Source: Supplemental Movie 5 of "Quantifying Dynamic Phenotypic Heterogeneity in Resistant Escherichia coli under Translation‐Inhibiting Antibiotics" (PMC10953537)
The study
The authors follow single cells of a resistant E. coli K-12 strain by time-lapse microscopy under several concentrations of chloramphenicol, an antibiotic that blocks translation at the ribosome. They measure reporter fluorescence, cell area and time between divisions.

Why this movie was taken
It is one of two fluorescence recordings of separate micro-colonies in 0.8 mM chloramphenicol, below the stated minimum inhibitory concentration of 1.0 mM. The strain is cspC-YFP(::cat): the stress-response gene cspC is fused to YFP (shown yellow; brightness reports cspC expression), and the cat gene encodes an enzyme that inactivates the drug. Cells lie on an agarose pad in a flow chamber at 37 °C, with fresh M9 medium plus drug pumped in. Single panel, fluorescence channel only, 100× oil objective. The methods give one image every 12 min for 30–35 h per experiment; this file has 102 frames, with no printed clock or scale bar, so its exact time span is not confirmed.

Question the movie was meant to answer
How do YFP signal, growth, division and cell shape of the individual cells in a micro-colony behave over time in this drug concentration?

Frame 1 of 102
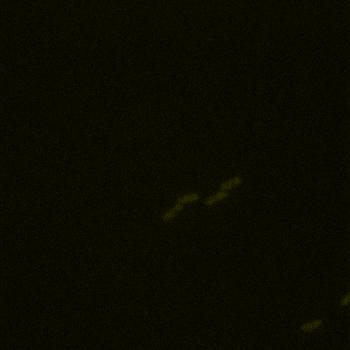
These Escherichia coli cells must keep making protein while chloramphenicol works against them. The drug enters the cell and binds the large ribosomal subunit at the peptidyl transferase centre, stalling elongation. Chloramphenicol acetyltransferase, the product of cat, uses acetyl-CoA to acetylate the drug so that it no longer binds. Each cell's internal drug level therefore depends on influx against enzyme activity, and the enzyme itself has to be translated and is diluted by growth. At 0.8 mM, close below the MIC, small differences between cells could matter. CspC, a cold-shock-family RNA-binding protein, is linked to stress-gene expression; its YFP fusion reports a balance between synthesis and dilution, so a cell could brighten because it makes more CspC or because it grows less.

At the start, the founders express CspC-YFP weakly and fairly evenly, only just above background. Four short rods lie in two end-to-end pairs, with one separate cell and part of another at the field edge. Each pair probably consists of sisters from a recent division, or a cell finishing septation; fluorescence alone cannot show whether the envelopes have separated. No cell is filamentous. One frame cannot tell whether these cells are growing or stalled, nor how long they have been exposed to drug.

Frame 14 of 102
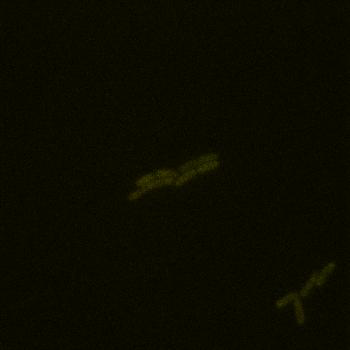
The founders are growing, which the first frame could not settle, and they keep growing through frame 14: the two central pairs together now cover about twice their frame-1 area. Sisters in each pair slide alongside one another, already starting by frames 2-4, so the two-abreast rafts come from elongating rods slipping past each other and need no division. Whether any founder has divided is unresolved. From frame 5 to 14 the area rises steadily by about a third, a doubling time of roughly 20 frames, or 4 h at the nominal 12 min. That is slow for *E. coli* but not stalled, so translation continues under drug, presumably because CAT clears enough chloramphenicol.

One step does not fit this pace. Between frames 4 and 5 the field jumps, the rafts gain roughly a quarter to a third in area and CspC-YFP brightens by about a quarter, while the neighbouring rods become one line of touching cells. An unrecorded interval is likelier than a growth burst, so elapsed times may be underestimates; refocusing could add to the brightening. After the jump CspC-YFP stays nearly level, so synthesis about matches dilution.

The neighbouring line breaks at frame 7, when its end rod lies free, and by frame 8 that rod meets the next one as a V. Its contact with its sister had therefore already given way. No cell is filamentous.

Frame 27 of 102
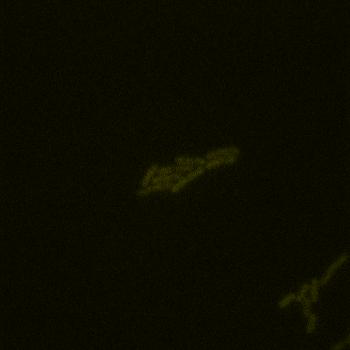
Growth continues at the same slow pace: the micro-colony gains a little over half its frame-14 area by frame 27, and the gain is spread evenly, about a quarter by frame 21 and a fifth more by frame 27. The doubling time stays near 21 frames, about 4.3 h at 12 min per frame, so CAT is probably clearing enough chloramphenicol to keep some ribosomes translating. The rafts elongate, buckle out of line and merge into one staggered patch as new cell length outgrows the two-abreast arrangement.

The neighbouring group grows at a similar rate. Its arm becomes two rods abreast, and by frame 27 new cell length fills the junction of the V, displacing the rods around it. Some cells there have probably divided, but septa are too blurred to count. Two separate groups sharing one rate suggests that their common drug and medium conditions set it, more than crowding.

CspC-YFP stays dim and roughly even, its summed signal rising about as fast as area, so synthesis is keeping pace with dilution and no bright stressed subset is evident. One straight arm of the neighbouring group could be a longer cell or two rods end to end; no cell is clearly filamentous.

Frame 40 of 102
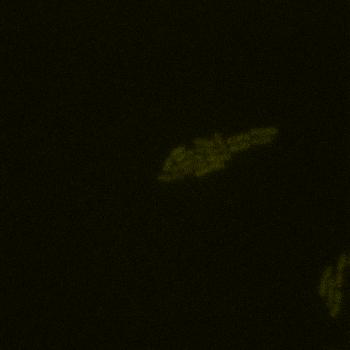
The colony keeps growing under drug, but more slowly: the main patch gains about a third in area from frame 27 to 40, against a little over half in the previous interval of equal length. Its doubling time lengthens from about 4 h to about 6 h at 12 min per frame. Chloramphenicol gaining slightly on CAT would fit, and so would cells adjusting to the pad; the movie reports neither drug nor enzyme. The two-abreast end extends gradually, while cells in the wider part push outward and leave a ragged margin. Some have probably divided, but individual septa cannot be followed.

The neighbouring group reorganises abruptly. Within the single step from frame 33 to 34 the splayed limb of its V swings in beside the neighbouring rods, so the base becomes a nearly parallel bundle. Its end-to-end arm remains, clearly visible in frames 35-39, and only drift hides it at frame 40. A swing this fast after many still frames suggests that a contact gave way under stored growth pressure, or that the pad or flow shifted; steady pushing alone would be gradual.

CspC-YFP stays dim and roughly even, with summed signal rising slightly less than area, so synthesis at most matches dilution. No filament is evident.

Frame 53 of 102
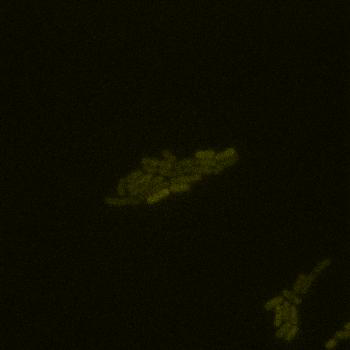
Translation continues to support slow growth, but the cells are no longer uniform in CspC-YFP. One short rod on the main patch's outer margin becomes distinctly brighter by about frames 47-49 and stays so through frame 53, and a few cells at the patch's far tip brighten more mildly. Summed light from packed neighbours should favour the interior, so it explains these marginal cells poorly. The patch's total signal rises by about half while its area rises by a third, so CspC-YFP is now accumulating faster than growth dilutes it. These cells may be making more CspC, or growing more slowly and diluting it less. Whether the bright rod is slow-growing is unclear.

The main patch enlarges by about a third, mostly by widening, and its two-abreast end becomes thicker. Its doubling time stays near 6 h at 12 min per frame, so the slower pace reached in the last interval holds. Resolvable cells are short rods, so division is probably keeping up with elongation.

In the neighbouring group, with its arm again in view, the packed base broadens, and by frame 50 a rod splays outward from it, probably pushed by growing neighbours.

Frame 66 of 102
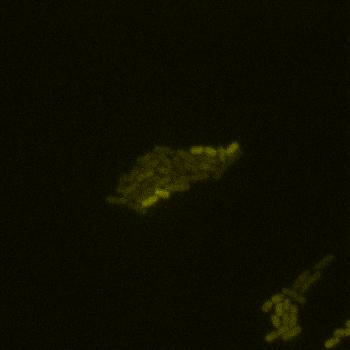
The brightest CspC-YFP cells are still growing and dividing, which settles whether the marginal rod had stalled. A constriction appears in that rod at frame 55 and divides its signal by frame 56; both halves then lengthen, and by frame 66 two bright, apparently separate daughters sit at an angle. A brighter rod near the patch's far tip similarly becomes two by about frames 59-61. Both lineages brighten while their combined length increases, so slower dilution alone cannot explain the signal: they are probably making additional CspC, and daughters inherit the raised state. The whole patch points the same way, with total signal up about 60% against an area gain of about a fifth.

That area gain is smaller than in the previous interval, so growth is slowing as CspC-YFP climbs. The bright lineages are not obviously growing more slowly than the rest.

Other marginal cells remain dim, so edge exposure alone is a poor explanation. The main patch widens and fills its marginal notches, while the neighbouring group's base brightens more than its arm and pushes rods outward. Resolvable cells remain short, so translation still supports elongation and division under drug.

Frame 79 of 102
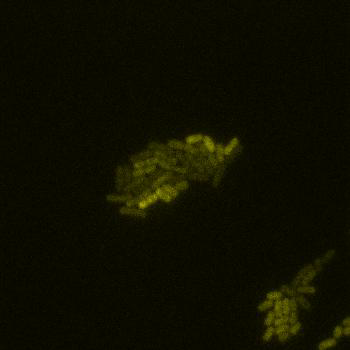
Raised CspC-YFP is now shared by more cells, and the cells carrying it are still growing, though slowly. On the lower margin, one bright daughter gives way to a broader cluster by frames 73–79, probably two short rods side by side after a division, while its sister lengthens. The bright pair on the opposite margin elongates by roughly a third and bows outward into an arch without clearly dividing, so those cycles probably exceed this interval. Several interior cells also brighten by frames 77–79 while their neighbours stay dim, which suggests differing synthesis or dilution between lineages more than position at the edge.

The main patch mainly widens, pushing rods out from its lower margin and tip. Individual cells blur near the tip from about frame 75; crowding may be tilting them or starting a second layer, but defocus could do the same. In the neighbouring group, the base packs with bright short rods while most of the arm stays dim. No cell is clearly filamentous, so division still keeps up with elongation.

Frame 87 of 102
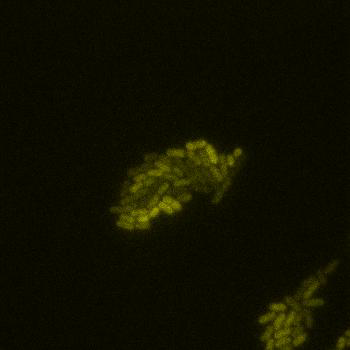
Bright CspC-YFP lineages are completing slow division cycles. The rod at the far tip constricts by about frame 83 and is two short cells by frame 87. One bright rod on the lower margin similarly resolves into two by frames 83-84. In the arch, at least one member now shows a constriction, so the cycle I called long may be ending. Elevated CspC therefore still does not mean arrest, and translation is sufficient to support septation.

Raised CspC-YFP also spreads through the patch. Cells at the lower end, mostly dim at frame 79, brighten by about half by frame 87 in uneven steps, and several interior rods brighten too, while a central region toward the far tip stays dim. Cell outlines are about equally crisp throughout, so focus is a poor explanation. Total signal rises by nearly a third while patch area rises by little more than a tenth, so CspC is being made faster than growth dilutes it. Slower dilution probably adds to this; cells stacked in a second layer would also add signal without area.

The neighbouring group's apparent loss of cells is drift out of view; no filament is evident.

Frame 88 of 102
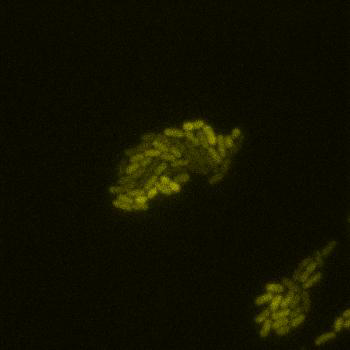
Cells in both groups are rearranged within this single step, which points to a disturbance more than to growth. In the neighbouring group, a rod that had stood out sideways from the arm for about ten frames swings to lie nearly along it, a second outlying rod folds in against the base, and the base itself becomes rounder. At the main patch's far tip a dim rod tilts outward in the same step. They turn in opposite senses, so this is not whole-field rotation. Slow pushing by neighbours would hardly move separate groups at once; a shift of pad or flow, or a longer pause than the nominal 12 minutes, fits better.

No new septation is clear. CspC-YFP keeps the same pattern: the lower-end cells and the arch stay bright and the central region toward the far tip stays dim, so the lower-end rise was not a one-frame flicker. Total signal and area step up a little more than usual in both groups, which again allows a longer gap. Drift restores the neighbouring group's base to view, confirming that no cells were lost there.

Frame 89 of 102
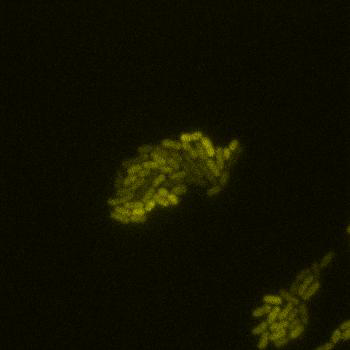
Nothing suggests a change in growth or CspC-YFP state over this single step, as expected for cells whose cycles span many frames under chloramphenicol. The same lower-end cells and arch remain bright and the central region toward the far tip remains dim, so the differences between cells outlast frame-to-frame flicker. The upper member of the arch again shows a notch near its middle, which supports the earlier reading that septation is under way, although fluorescence cannot show whether its daughters have separated. Bright cells on the lower margin look more like separate short rods, but interior rods blur at the same time, so a focus shift is enough to explain both.

In the neighbouring group, the splayed rod turns only a little further and comes to rest nearly parallel against an adjacent rod. Most of its swing happened in the previous step, so this looks like settling after a disturbance, with side contact now holding it, more than steady pushing by growing neighbours. No filament or newly arrested cell is evident.

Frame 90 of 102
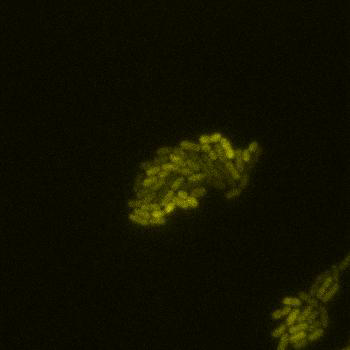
The upper member of the arch is probably close to completing its division: the notch near its middle, seen in the last frame, is now a clearer gap between two short, equally bright halves. Because the notch persists and the halves meet at a slight angle, septation explains it better than flicker, although sharper focus across the patch probably exaggerates the step and envelope separation remains unproven. Its partner is still one longer rod without a clear constriction, so two neighbouring cells with similarly high CspC-YFP are at different stages of the cycle. Division timing therefore does not follow directly from reporter level in this pair.

Elsewhere growth is too slow to register over one step, and the bright lower-end cells and dim central region keep their contrast. In the neighbouring group, the rod that had been swinging now stays nearly parallel to its neighbour, so its turning has paused, perhaps because side contact holds it. The end of that group's arm leaves view through drift.

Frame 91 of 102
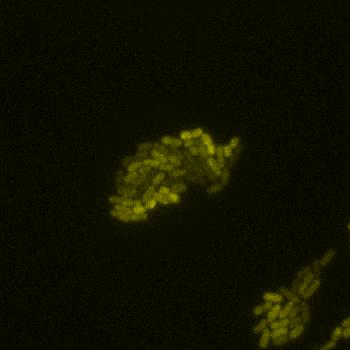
The cells hold their growth and CspC-YFP state over this step, as expected when a division cycle spans many frames under chloramphenicol. In the arch, the gap between the two halves of the upper member persists even though much of the patch interior looks blurrier, so sharper focus alone did not create it. That strengthens the case for septation, while its partner remains one longer, slightly bent rod without a convincing constriction. The lower-end cells stay bright and the central region toward the far tip stays dim. The outer of the two short rods projecting at that tip now nearly matches its neighbour in brightness, but one frame cannot separate synthesis from a change in focus.

In the neighbouring group, the previously swinging rod stays parallel to the cell beside it, which fits side contact holding it. Drift restores the arm's end and exposes more of a third group at the field edge. Its visible cells are short and moderately bright, so raised CspC-YFP without filamentation is not confined to one micro-colony.

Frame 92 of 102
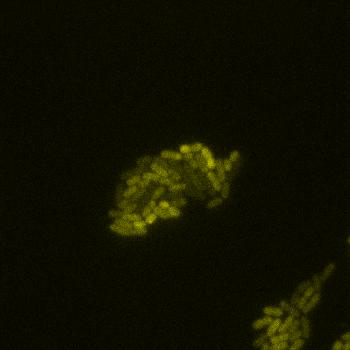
The cells show no resolvable growth step here, and CspC-YFP keeps its broad pattern, with the lower end and arch bright and the central region toward the far tip dim. Within the arch, the two halves of the upper member, equally bright until now, differ: the outer half stays bright while the half nearer its partner dims. A stable fusion protein in slowly growing cells would hardly be lost or diluted that far in one step, so a slight tilt or focus difference is likelier than changed expression. That the halves vary separately fits two daughters, but does not prove it. The partner remains one bent, unconstricted rod.

The rod beside the arch, which looked notched last frame, is now nearly continuous, so a single-frame gap is weak evidence of septation. The neighbouring group's lower cells are hidden by drift, and its visible rods remain short, with no filament evident.

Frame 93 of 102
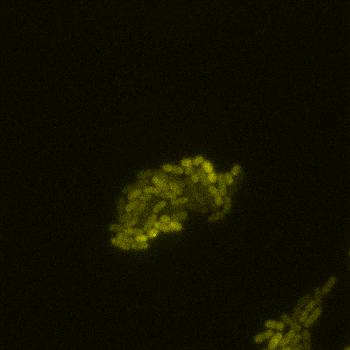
Division is probably further along in the arch than the last frame suggested. The two halves of its upper member are almost equally bright again and separated by a clear gap, so the one-frame dimming of the inner half was probably tilt or focus, not CspC-YFP loss, and the case for two daughters grows stronger. Their partner, until now one bent rod, shows a first notch near its bend. If that persists, the partner is septating a few frames after its neighbour despite similar CspC-YFP, which fits loosely staggered cycles. The rod beside the arch also regains the notch seen in frame 91, making a real constriction more likely than I allowed.

Margins look crisper in several places, so better focus may be revealing older constrictions rather than new ones. The lower end remains bright and the central region toward the far tip dim, with no resolvable growth. Drift hides more of the neighbouring group's base and nearly all of the third group; no visible cell is filamentous.

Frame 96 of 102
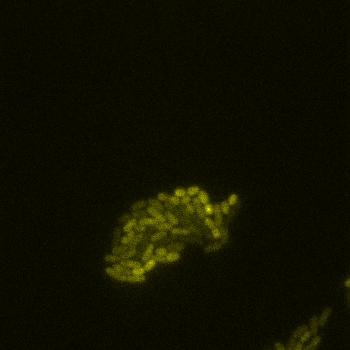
The arch cells are carrying division through: the notch near the bend of the upper member's partner, which needed to persist, stays visible through the general blur of frame 94 and deepens step by step. By frame 96 it separates two short, bright halves set at an angle. A notch that deepens while focus worsens and recovers is better explained by septation than by focus. The upper member also keeps its gap, now clearer, so what were two high-CspC-YFP rods look like a chain of four short cells, with septation staggered by only a few frames. The rod beside the arch likewise shows its notch after the blur, which supports a real constriction. Envelope separation remains unproven.

One partner half gains an intense spot in frame 96, while a similar spot in a lower-margin cell at frame 93 has faded; tilt or focus is likelier than such rapid CspC synthesis. The patch as a whole shows no resolvable expansion over these few frames. At its lower end, a smooth outer edge could be one longer rod or two end to end, so I would not call it filamentation. Drift hides most of the neighbouring group.

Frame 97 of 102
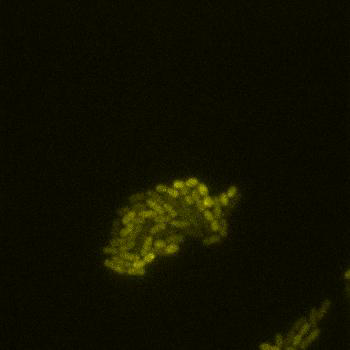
The lower-end cells are probably keeping division in step with elongation. The smooth outer edge that left one longer rod possible in the last frame now shows a break and slight kink between two shorter segments, which favours two rods end to end over a filament. Crispness improves across much of the patch, so this probably reveals an older boundary rather than a septum formed in one step.

In the arch, the chain of four short cells keeps its gaps, and the rod beside it still looks like two halves, so both septation readings hold. The intense spot in one partner half has faded to roughly its neighbours' level. A stable fusion would hardly be made and lost that fast, which supports tilt or focus over a burst of CspC synthesis.

The contrast between bright margins and the dim central region persists, with no resolvable expansion. Drift brings back more of the neighbouring group, whose resolvable rods remain short.

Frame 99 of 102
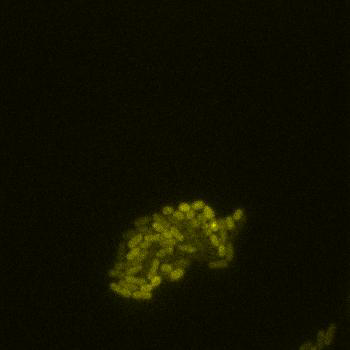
The cells beside the arch have probably gone further through division. The rod whose notch came and went now appears as two short, rounded bodies with a clear gap, which holds in frames 98 and 99 and strengthens the case for septation. The arch's own chain keeps its boundaries. At the lower end, the outer-edge break is nearly lost in frame 98 but returns clearly in frame 99, which again favours two rods end to end, with focus changing how well the boundary shows.

An intense spot reappears in frame 99, probably in the same arch cell as in frame 96. That recurrence makes a purely random flicker less likely: the cell may be tilted, or may hold a local concentration of CspC-YFP that moves in and out of focus. A burst of synthesis remains a poor explanation.

The dim rod at the far tip is better defined but not filamentous. Overall growth is unresolvable, and drift hides most of the neighbouring group.

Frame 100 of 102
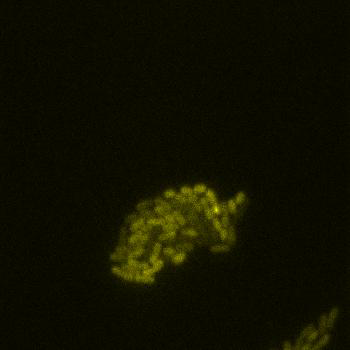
The intense spot in the arch is probably a recurring feature of one particular cell. It stays as bright as in the last frame and in the same place while much of the patch blurs, so sharper overall focus alone does not explain it. It was nearly absent two frames ago, however, so it is not constant. The cell may be tilted or overlapped by its neighbour, summing their light, or it may hold a local concentration of CspC-YFP, perhaps an aggregate or a pole-enriched pool. The spot sits close to the boundary with the next cell in the chain, so fluorescence cannot separate these options.

The short, rounded cells along the arch's outer margin keep clear gaps despite the blur, which again supports completed or advanced septation. Other boundaries in the chain and along the lower end become nearly continuous, but cells do not undo septation, so focus is the likely cause.

The patch shows no growth resolvable over one step, and its central region stays dim. Drift exposes more of the neighbouring group, whose rods are short and mostly dimmer than those of the main patch, with no filament evident.

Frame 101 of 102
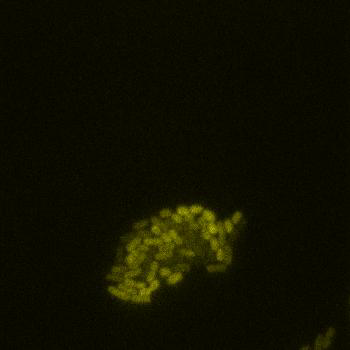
The chained cells in the arch keep their septation state. The boundary that had blurred into a nearly continuous strip again separates two short, rounded bodies, as expected if division there is complete or well advanced and focus only hid it. The outer-margin cells also remain distinct.

The intense spot no longer stands out as a compact point. Signal now fills that short cell more evenly and leaves it only slightly brighter than its neighbours, as it did in the earlier frames between the spot's appearances. A tilted or overlapped cell seen at changing focus explains this most simply; an aggregate moving out of focus remains possible, but rapid loss of CspC-YFP does not fit.

The lower-end outer edge looks smooth again, so its two-rod reading still rests on the sharper frames. The central region stays dim and the patch shows no growth measurable over one step, consistent with slow cycles under chloramphenicol. Drift hides most of the neighbouring group.

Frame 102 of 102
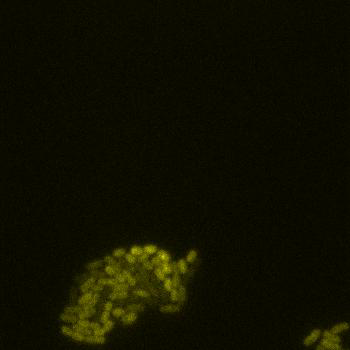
The cells end the recording still organised as slowly dividing short rods, with no new septation resolvable in this last step. In the arch, the two outermost short cells keep a clear gap. The break in the lower-end outer edge is faintly visible again, which favours two rods end to end over one long cell. A compact bright spot returns in an adjoining arch cell, so a tilted cell or a local CspC-YFP concentration changing focus both remain possible. Drift exposes more of the neighbouring group, where the visible rods are short and moderately bright.

Over the movie, a few dim founders became a patch of several dozen cells covering about eleven times their area, without clear filamentation. At 12 min per frame that is about 20 h, perhaps longer given the jump after frame 4. Area doubling lengthened from about 4 h early to about 9-11 h late, though cells entering a second layer would hide some late growth. CAT probably keeps enough ribosomes free for this growth, while CspC-YFP rises unevenly and the central region stays dim. Bright cells still divided, so elevated CspC does not mean arrest; whether it helps them tolerate chloramphenicol cannot be judged here.

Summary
Chloramphenicol stalls ribosomes, while the cat-encoded enzyme acetylates the drug; their balance probably leaves these *E. coli* enough translation for slow growth. CspC-YFP reports synthesis set against dilution. Times assume 12 min per frame and may be too short, because the field, cell area and brightness jump together between frames 4 and 5 and imaging was probably interrupted there. The four central founders elongated, slid two abreast and grew steadily, with area doubling in about 4 h through frame 27 (5.2 h). Doubling then lengthened to about 6 h (frames 27–53) and about 9–11 h later. Signal stayed low and even until about frames 47–49 (about 9.5 h), when a marginal rod brightened; it divided at frames 55–56, and by frame 66 (13 h) had two bright daughters. Brightening spread to many cells by frame 87 (17.2 h), while a central region stayed dim. Constrictions and gaps in the bright arch deepened over frames 87–99. By frame 102 (about 20 h) the patch held several dozen short cells covering about eleven times the founders' area, an average doubling near 6 h.

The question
The movie answers this partly. CspC-YFP rises unevenly: dim and uniform in frame 1, a few bright cells by frame 66, many beside dim ones in frames 90–102. From about frame 50, total signal outpaces area: it rises about 60% against 20% in frames 53–66 and again in 66–79. Signal gained per unit area is about threefold higher in frames 66–87 than in 27–40, so slower dilution alone is not enough and synthesis probably rose; stacked cells could add some signal later. Growth slows but does not stop: area still gains about a fifth from frame 87 to 102. Part of the late slowing may be hidden growth, because in other *E. coli* microcolonies spread slows once a second layer forms (PMC4208374), but the neighbouring group slows too, from about 4 h to about 8 h. Bright cells can still divide (frames 55–56 and 83–87), so high signal does not mean arrest. Resolvable cells remain short, with no clear filament. Individual division times and full lineages cannot be read reliably, because packing, focus changes and drift hide boundaries. Another cat-carrying *E. coli* elongated normally at a chloramphenicol dose well below its MIC (PMC9090333), but without a drug-free control this movie cannot attribute slowness or brightening to the drug.

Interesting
1. Related cells share raised CspC-YFP: the marginal rod's daughters stay bright (frames 49–66), and the neighbouring group's base outshines its arm. Expression may be inherited over a division. Moderately sure; lineage tracking with phase contrast and a constitutive second reporter would separate this from dilution or local conditions.

2. Many arch and margin cells look shorter and rounder in frames 96–102 than in frame 66. Bright, short, rounded cells also come to dominate the paper's second 0.8 mM recording. Septation may be outpacing elongation, giving smaller cells as growth slows. Low to moderate confidence, since tilting also foreshortens rods; membrane dye with z-stacks would give true lengths, and FtsZ imaging would show active division.

3. The central region toward the far tip blurs from about frame 75 and barely brightens from frame 79 to 101, while the interior beside it brightens by about half. These cells may make less CspC, or crowding may have lifted them out of focus; their blur makes the second at least as likely. Low confidence; z-stacks would decide, and a CAT reporter could test whether drug clearance differs there.

